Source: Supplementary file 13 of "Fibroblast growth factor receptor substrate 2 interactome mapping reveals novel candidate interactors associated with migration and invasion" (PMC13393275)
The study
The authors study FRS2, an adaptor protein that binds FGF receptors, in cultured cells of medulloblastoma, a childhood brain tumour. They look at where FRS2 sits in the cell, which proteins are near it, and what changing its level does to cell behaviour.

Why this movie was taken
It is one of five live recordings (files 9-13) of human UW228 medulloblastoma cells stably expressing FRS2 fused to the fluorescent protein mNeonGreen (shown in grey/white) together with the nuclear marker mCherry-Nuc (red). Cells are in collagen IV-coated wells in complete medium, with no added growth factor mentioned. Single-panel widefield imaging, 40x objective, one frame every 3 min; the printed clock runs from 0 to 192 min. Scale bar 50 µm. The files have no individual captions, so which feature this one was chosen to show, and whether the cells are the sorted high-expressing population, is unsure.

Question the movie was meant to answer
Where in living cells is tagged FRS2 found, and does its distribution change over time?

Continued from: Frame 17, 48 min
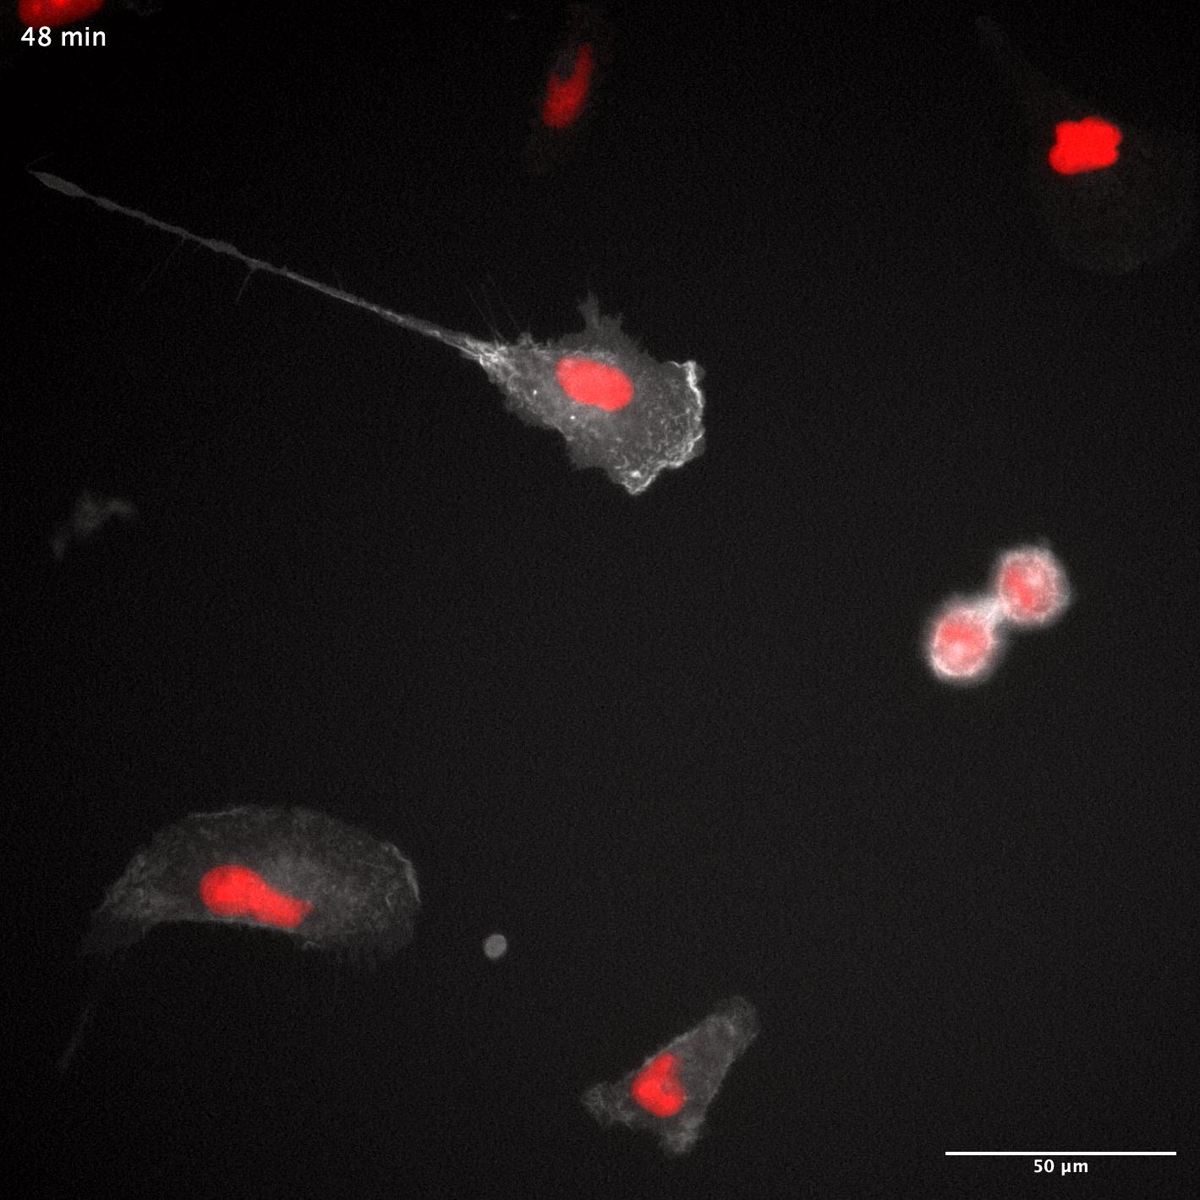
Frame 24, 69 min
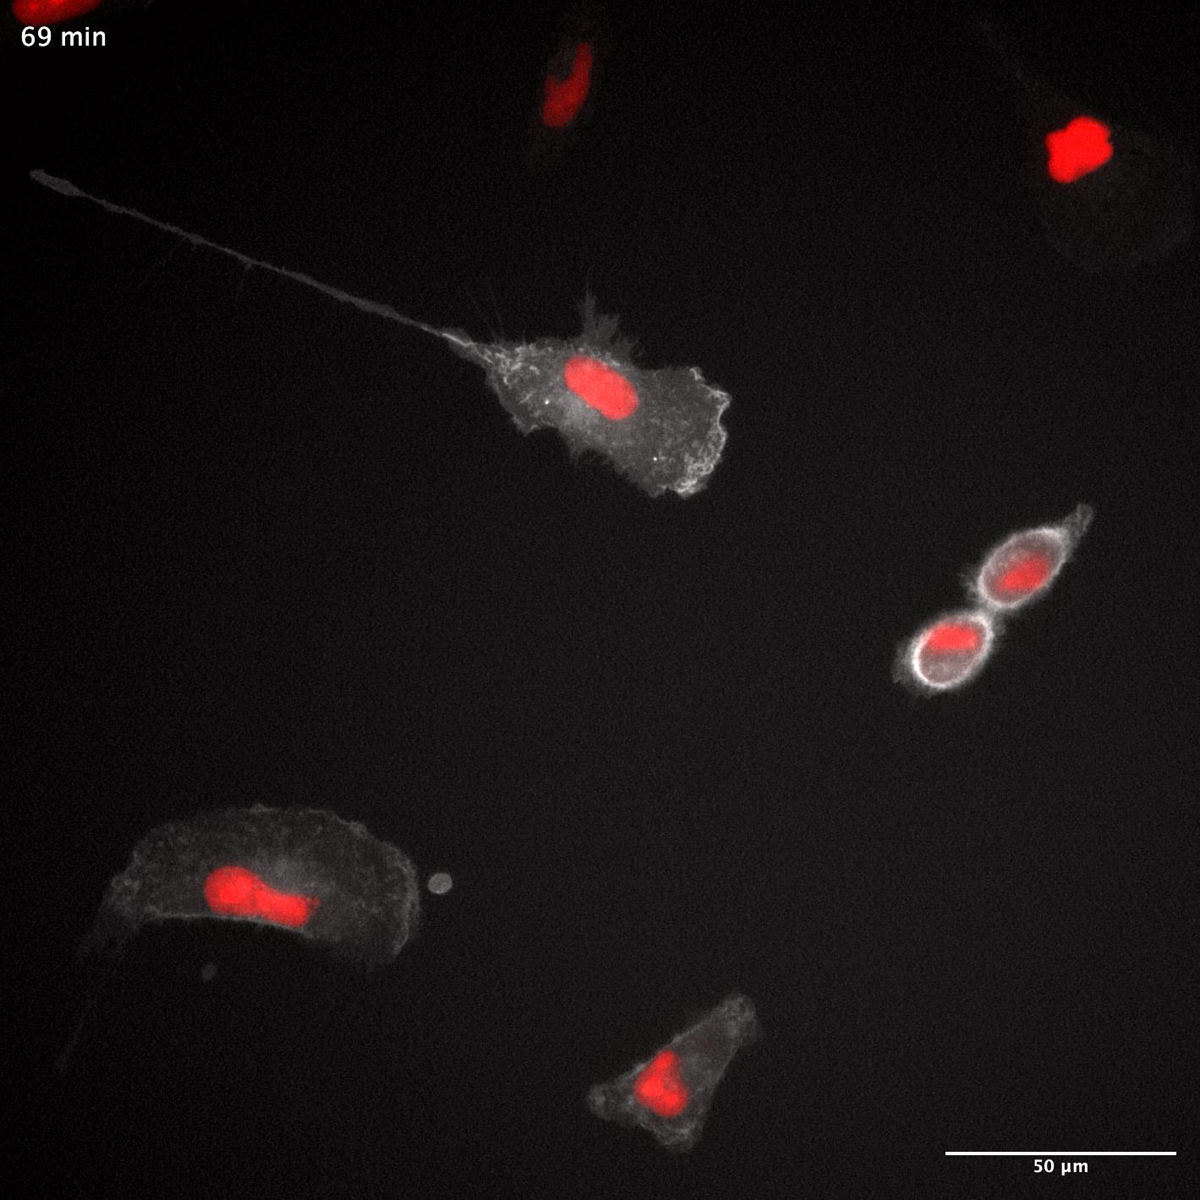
The daughters are beginning to respread, mainly at the poles facing away from each other. A small protrusion appears on the upper daughter at 54 min and lengthens, and by 69 min that cell is oval with a tapered process, while the lower daughter grows a fringe on its far side. Probably mitotic cortical tension is easing as adhesions rebuild. FRS2 now forms a sharper rim around a dimmer interior; flattening or a better focal plane could explain this without new membrane recruitment. mCherry-Nuc is compact in each daughter, consistent with continuing nuclear import. A short FRS2-positive neck still joins them, so abscission remains unresolved.

The polarised cell's front advances about 5 µm, its nucleus only 1–2 µm, so its lamella lengthens while the tail tip holds. A bright punctum, if the same one each time, travels roughly 17 µm from near the nucleus toward the front between 60 and 69 min, suggesting a vesicle moving along microtubules. The crescent cell still ruffles without advancing.

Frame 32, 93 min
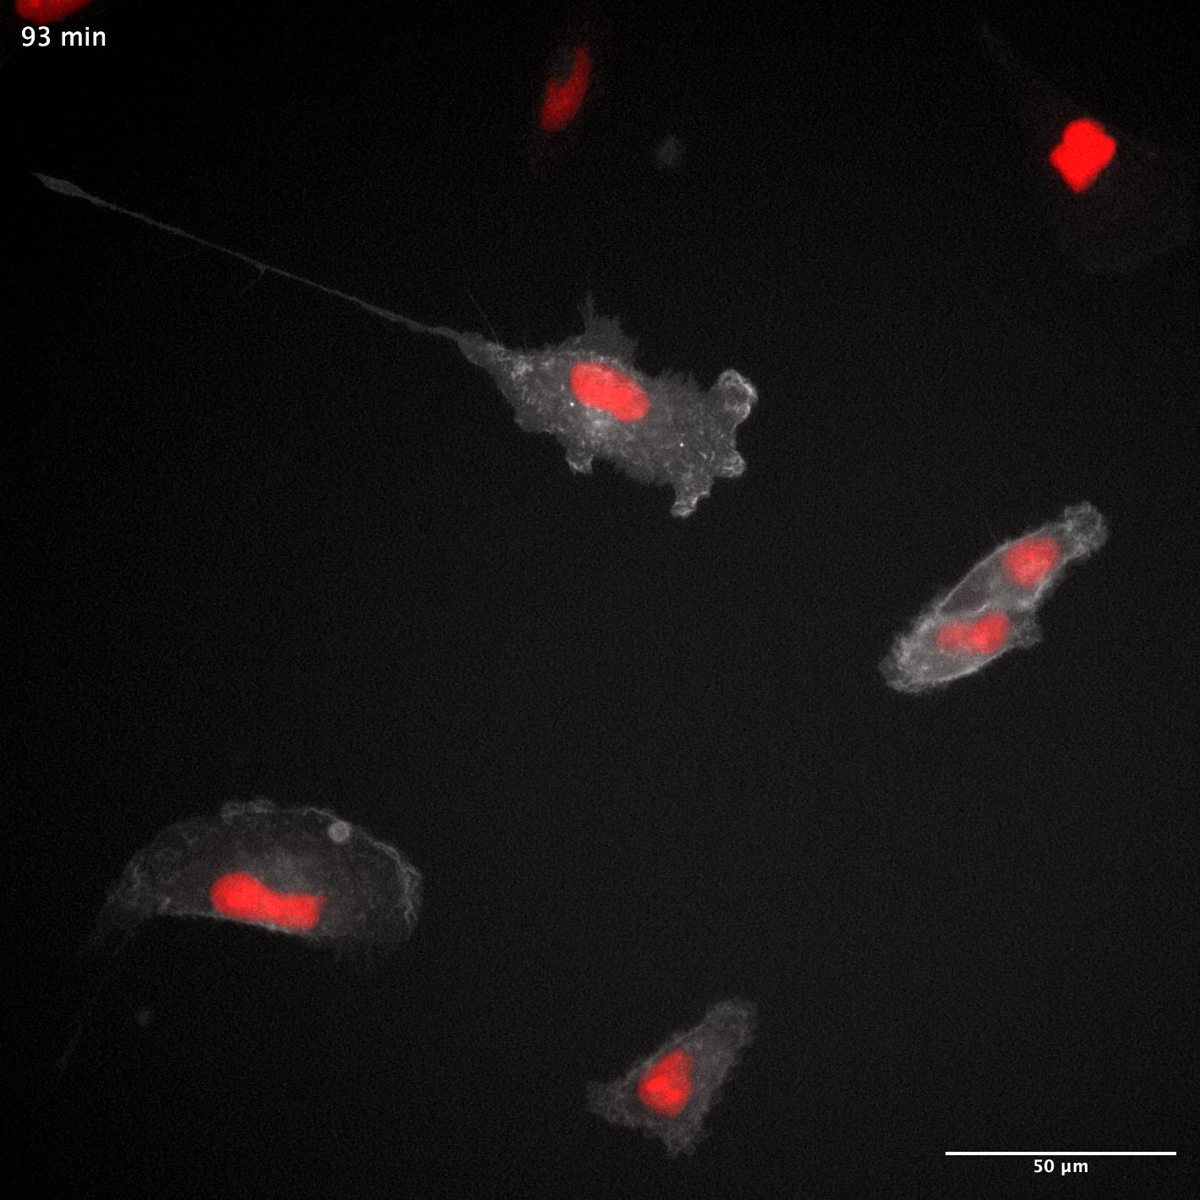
The daughters finish rounding down and spread against each other, in sequence. The upper cell flattens first, extending into the gap by 78 min while its sister is still a bright-rimmed oval; the lower follows by about 84–90 min. Their nuclei first move apart, from about 21 to 25 µm by 75–78 min, and are back to 20 µm at 93 min, so the gap is filled mainly by cell bodies spreading rather than by nuclei coming together. FRS2 now marks the boundary between them, where two membranes lie together, and this hides the bridge, so abscission is still undecided. Their strong FRS2 rims fade as they flatten, supporting the view that much of that brightness came from tall, edge-on membrane. Ruffles form at the outer poles.

The polarised cell's front breaks up. From 84 min its ruffled margin resolves into three FRS2-rich lobes, the upper reaching about 6 µm further, with indented edge between. Probably protrusion persists at a few sites while the intervening edge stalls or retracts. The nucleus advances only about 2 µm and the tail stays extended.

The crescent cell's front barely advances. A drifting particle overlaps it intermittently, so uptake is not shown.

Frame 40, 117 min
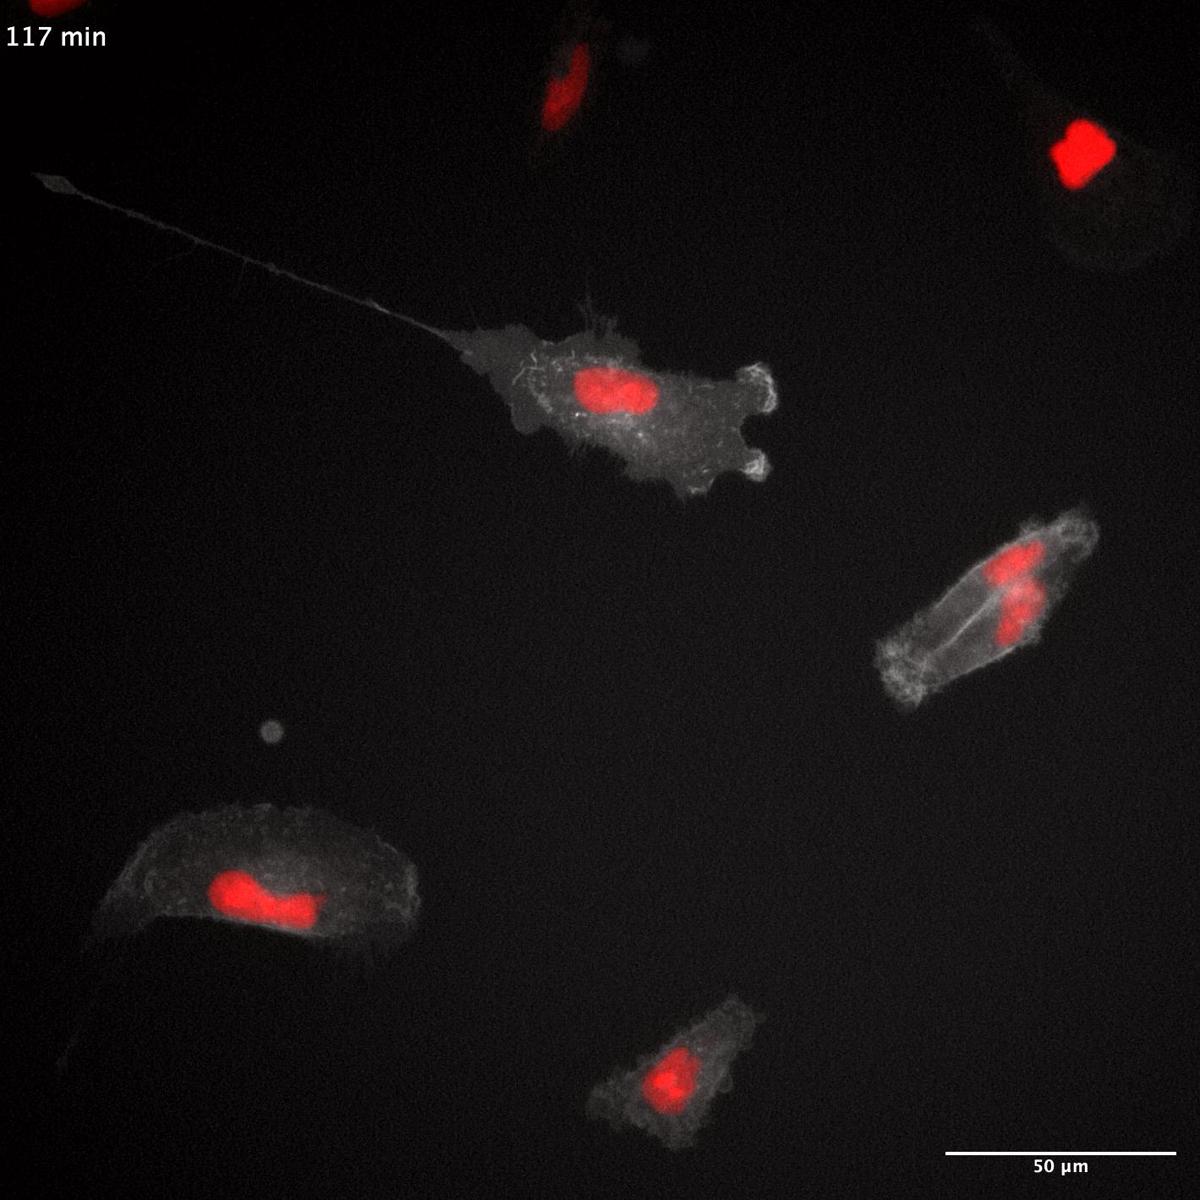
The daughters are sliding alongside each other, mainly between 96 and 108 min. The lower daughter's nucleus moves about 11 µm toward its sister, halving the nuclear spacing to roughly 10 µm, while the upper daughter's body extends the other way along its sister toward the ruffled lower end. The cells now lie side by side, with both nuclei near one end of the pair. This may be recentring as each cell rebuilds its microtubule array after mitosis. Their contact changes from a short oblique boundary to a straight line over 20 µm long. FRS2 marks this line strongly, as expected from two apposed, edge-on membranes, though junctional enrichment is possible. Abscission remains hidden.

In the polarised cell, the upper and middle front lobes advance 4–5 µm while the lower one retracts, and the edge between the two survivors curves inward, probably pulled taut between adhesions. The tail base spreads into a smooth sheet, dim in FRS2 probably because it is flat. Short, bright FRS2 strands behind the nucleus could be surface folds or tubular endosomes. The tail tip still holds.

The particle drifts off the crescent cell, so it was not engulfed.

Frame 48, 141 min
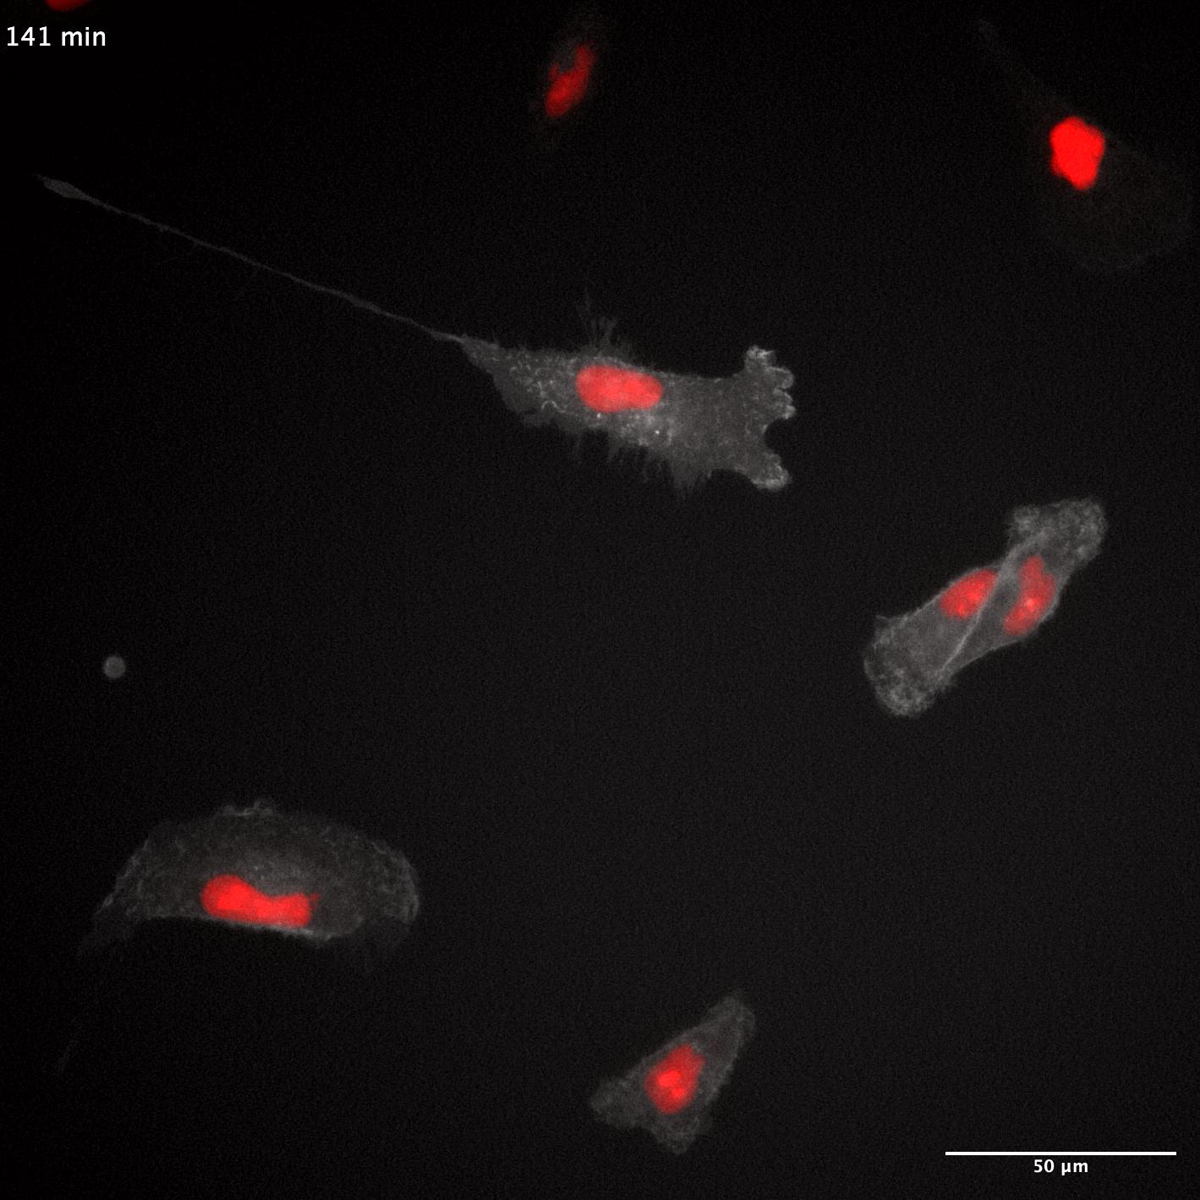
The daughters are turning from a symmetric pair into two cells facing opposite ways, and they exchange ends as they do so. The nucleus that began nearer the upper end travels about 12 µm along their contact at a fairly steady pace, passing its sister's by about 126 min, while the sister's moves about 4 µm the other way. They now sit opposite each other, about 13 µm apart, with the FRS2-marked boundary running between them. Each nucleus has moved toward a ruffling end that its own cell probably owns, which suggests the sisters are polarising antiparallel. The earlier clustering near one end was therefore temporary, not a settled recentring. No bridge is distinguishable.

In the polarised cell, both front lobes advance 3–6 µm and by 138 min the upper one splits into smaller FRS2-rich lobes, while the nucleus moves less than 1 µm. The smooth rear sheet draws in, and the lower flank retracts, leaving fine FRS2-positive fibres where its edge had been. This supports retraction fibres over filopodia there. The tail tip shifts only about 1 µm, so contraction has still not freed the rear.

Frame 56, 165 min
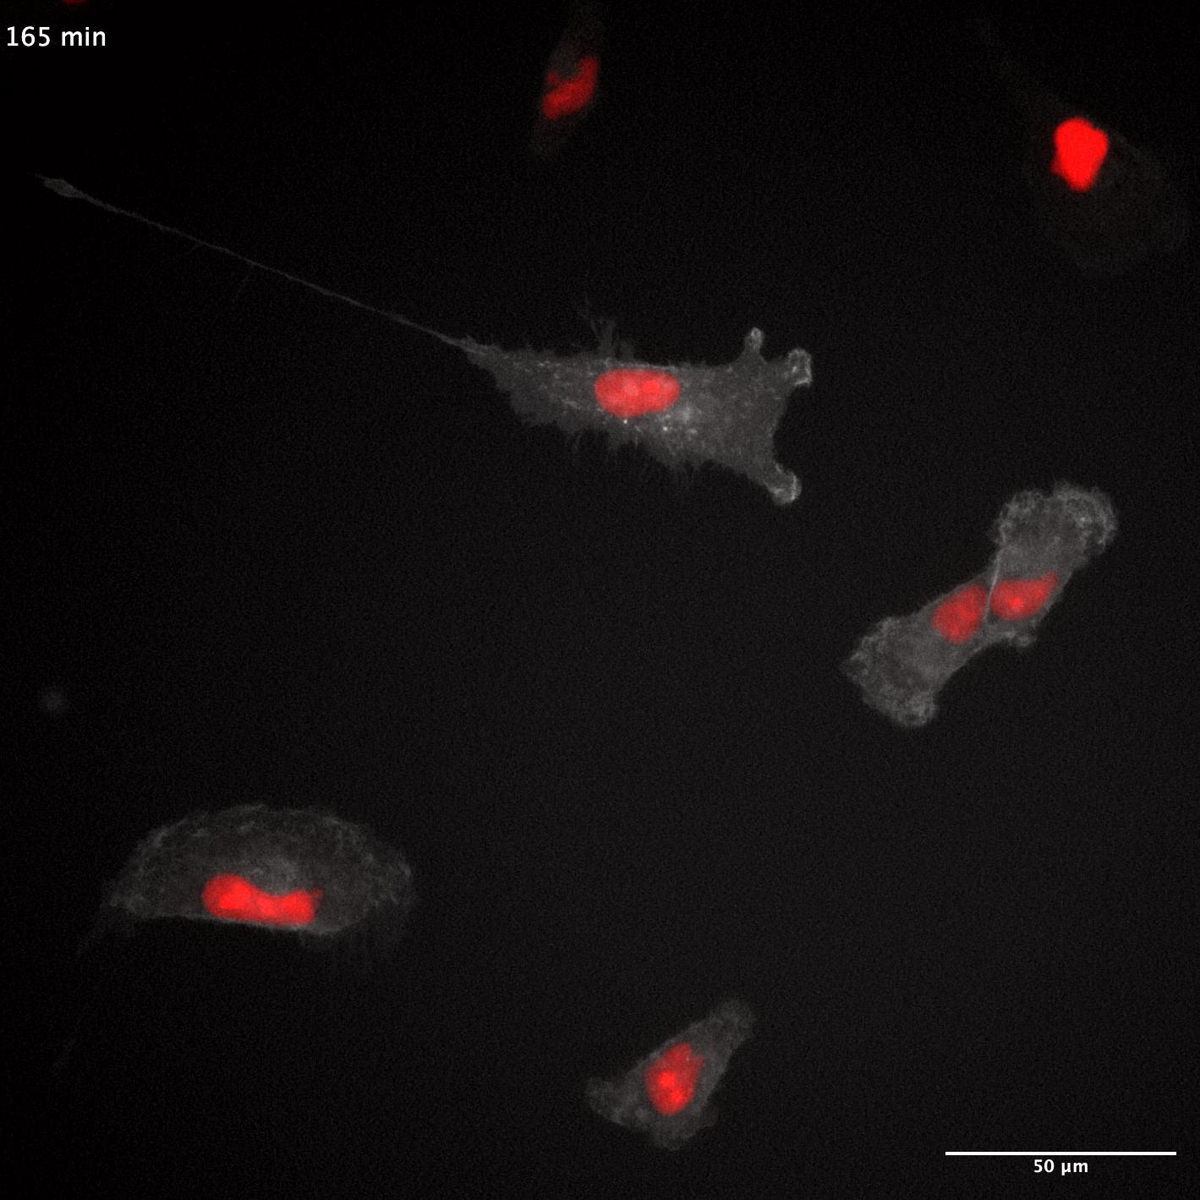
The sister cells are now pulling apart into opposite-facing migrators. Their FRS2-marked contact shortens from roughly 35 to 17 µm and swings across the pair's long axis, mostly between 144 and 153 min, as the nucleus of the upper sister rotates. A waist narrows at the contact while both outer ends broaden into FRS2-rich ruffles. Each end now clearly belongs to one nucleus, strengthening the antiparallel reading. The contact probably shrinks as the cells slide off each other's flanks, with opposing traction pulling on what remains. No bridge is visible, but abscission cannot be confirmed.

In the polarised cell, the front is consolidating around fewer protrusions. The middle lobe is absorbed by about 162 min, leaving a smooth concave edge between two corner lobes that advance 2–4 µm; a third knob narrows onto a stalk, probably as the membrane beside it retracts. FRS2 stays brightest on these ruffled tips. The nucleus catches up by about 4 µm, yet the tail tip holds.

The crescent cell ruffles without advancing.

